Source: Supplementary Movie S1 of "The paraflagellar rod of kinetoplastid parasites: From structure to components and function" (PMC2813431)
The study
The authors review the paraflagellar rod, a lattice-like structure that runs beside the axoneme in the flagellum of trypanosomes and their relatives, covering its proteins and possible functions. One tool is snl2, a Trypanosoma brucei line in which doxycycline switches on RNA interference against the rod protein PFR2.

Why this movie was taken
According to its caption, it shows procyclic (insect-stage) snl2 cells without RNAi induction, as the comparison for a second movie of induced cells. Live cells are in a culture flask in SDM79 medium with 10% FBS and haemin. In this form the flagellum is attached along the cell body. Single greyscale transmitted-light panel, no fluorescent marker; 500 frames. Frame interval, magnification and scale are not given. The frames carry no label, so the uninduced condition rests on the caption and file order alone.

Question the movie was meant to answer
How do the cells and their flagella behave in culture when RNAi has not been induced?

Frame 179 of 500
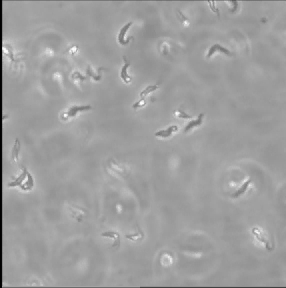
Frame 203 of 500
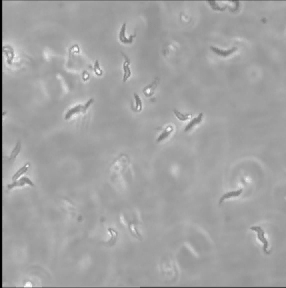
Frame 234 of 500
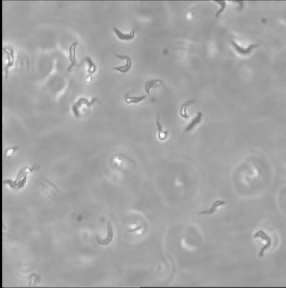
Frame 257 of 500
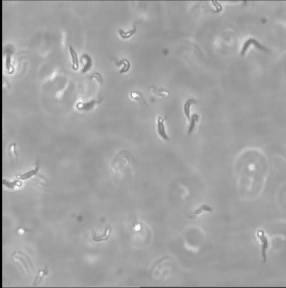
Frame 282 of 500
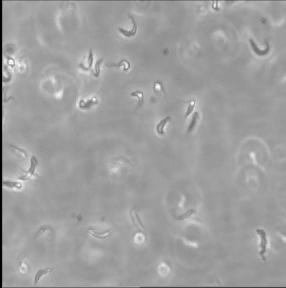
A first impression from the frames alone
Travelling cells advance a similar fraction of a body length per apparent bend cycle, even when the cycle slows. Seen, with rough readings: the upper-right cell advances about 0.3 body length per U-arch-U cycle when the cycle takes about 15 frames (203-234). It still advances about 0.3 when the cycle stretches to about 25 frames (282-311), as its pace falls. The right-edge swimmer (cycle about 11-12 frames) and the slender cell (about 11 frames, 455-472) also give roughly 0.3-0.4. Inference: in cells that travel, progress may be locked to the cycle like a screw pitch, so speed is set by cycle rate. Established: swimming trypanosomes roll about their long axis, so the cycle could be body rotation and not the flagellar beat. Counterexample: the thick cell cycles from C through straight to C (477-495) with no travel, so the coupling can fail. This rests on few cycles, and undersampling is possible.

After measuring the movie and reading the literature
One swimming trypanosome: steady advance per bend cycle
One of three insect-stage trypanosomes examined moved forward about a third of its body length each time its bent outline flipped over and back, whether that took about 15 or about 40 frames, probably because it rolls like a corkscrew; the other two gave mixed or no support for such constancy.

Trypanosomes are pulled by a flagellum attached along an asymmetric body and turn about their long axis as they swim. The first reader noticed that travellers gain a similar fraction of a body length (BL) per U-arch-U cycle and suggested a screw-like lock.

What is missing comes first. One unlabelled focal plane and an unknown frame rate cannot resolve roll handedness or time the beat, and fluid drift was not measured. Rolling is therefore an inference.

Constancy is clear in one of three named cells. The upper-right cell's period ranged from 13-15 to 42-51 frames, yet it advanced 0.25-0.42 BL per cycle. Random cycle boundaries matched that evenness in about 1% of trials, and rate followed speed with r=0.73-0.94, outside a shifted null. The right-edge swimmer (0.24 BL) supports constancy by one choice of crossing (p=0.001) and not the other (p=0.55). The slender cell (0.25 BL) does not (r=-0.06). A fourth, unlisted traveller gave 0.17-0.30 BL. Among ten automatic tracks with at least 1.5 cycles, three cycled almost in place, so cycling does not guarantee travel.

What is the cycle? In the upper-right cell the posterior flips slowly while the anterior flickers. In frames 273-286 the posterior was held, the tip moved, and the cell did not advance. But of four held phases, one (172-182) moved faster than the cell's average. In the right-edge swimmer, posterior and anterior speeds are less distinct, and diagonals run from anterior to posterior, as a slow bending wave would also give. The slender cell's tip changes almost every frame, so its beat is probably undersampled. Rolling remains the best reading, at about 65%.

Published work makes it expected. Procyclic cells roll at about 11 rad/s, giving about 3-6 um per roll by my division. Bloodstream cells take about eight beats per turn, attributed to drag on the asymmetric body. At very low Reynolds number rotation and translation scale together for a fixed shape (established physics). 'Speed is set by cycle rate' is untested as causation.

Induced cells (mmc2) seldom reverse curvature and cannot test the pitch; six of 27 listed tracks moved 0.75-0.98 BL with at most one cycle, with drift not excluded. The source passages report reduced motility after induction but no rolling or distance per cycle.

Conclusion: an expected regularity, convincing in one cell. High-speed, focus-resolved imaging of a marked flagellum in cells that change speed would decide it.

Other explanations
1. The slow cycle is a slow bending wave, the flagellar beat itself (about 17%). For: S-shapes between U and arch; anterior-to-posterior diagonals, clearest in the right-edge swimmer. Against: tip motion continues during a held posterior; antiphase at zero lag. A rolling helix can also give diagonals, so this is not excluded.
2. Aliased fast beat (about 10%). For: slender-cell tip changes nearly frame to frame. Against: smooth 13-51-frame flips with held phases that track speed. Cannot be excluded for the roughly 10-frame cycles.
3. Coincidence or selection of travellers (about 8%). For: slender cell at null level, right-edge swimmer depends on which crossing is used. Against: upper-right cell p about 0.01 both ways.
4. Stop-go activity that pauses beat and roll together: compatible with the best explanation and not separable here.

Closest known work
Nearest opened: PMC5308837 (Wheeler 2017; passages). Procyclic T. brucei roll at 11.0±3.0 rad/s; an unchanging swimmer follows a helix of constant pitch; calculated drag torque from forward motion correlates with roll frequency. Same stage and phenomenon. Left as new: advance per cycle within one cell while its rate changes, not found in the passages read and seen here in one cell.
PMC3499580 (passages): bloodstream cells turn 50±10 degrees per beat, 8±2 beats per turn, 2.8 Hz roll attributed to drag on an asymmetric body. Other stage.
PMC12136433 (passages): 20.5 Hz beat, 27.6 um/s, 2.7 Hz roll (about 10 um per roll, my division); modelled speed and roll both fall with rising sperm number.
PMC4288712 (passages): modelled velocity and roll frequency against flagellar winding.
PMC4752354 (passages): trypanosome rotation and low-Reynolds response.
PMC3116898 (not opened; abstract opening only): straighter trypanosomes swim more directionally.

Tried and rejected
First trackers jumped between cells or used wrong seeds; replaced by anchored tracking. Image registration gave zero drift but is dominated by the static border, so is not evidence. Pooled slope of advance on period was 0.002-0.004 BL/frame, with intervals just above zero: not strictly constant, though far below the 0.017 expected at constant speed; it mixes cells. The slender cell's 21.5-frame, 0.50 BL cycle probably merges two cycles, and without it r=0.94 between advance and period would not stand. One upper-right period (169.8-207.6) includes a partial dip near 195 that was not counted as a cycle. The trace of the stationary cell at (185,250) wandered and is discarded; the thick cell's trace ended at the slender cell and is not used.

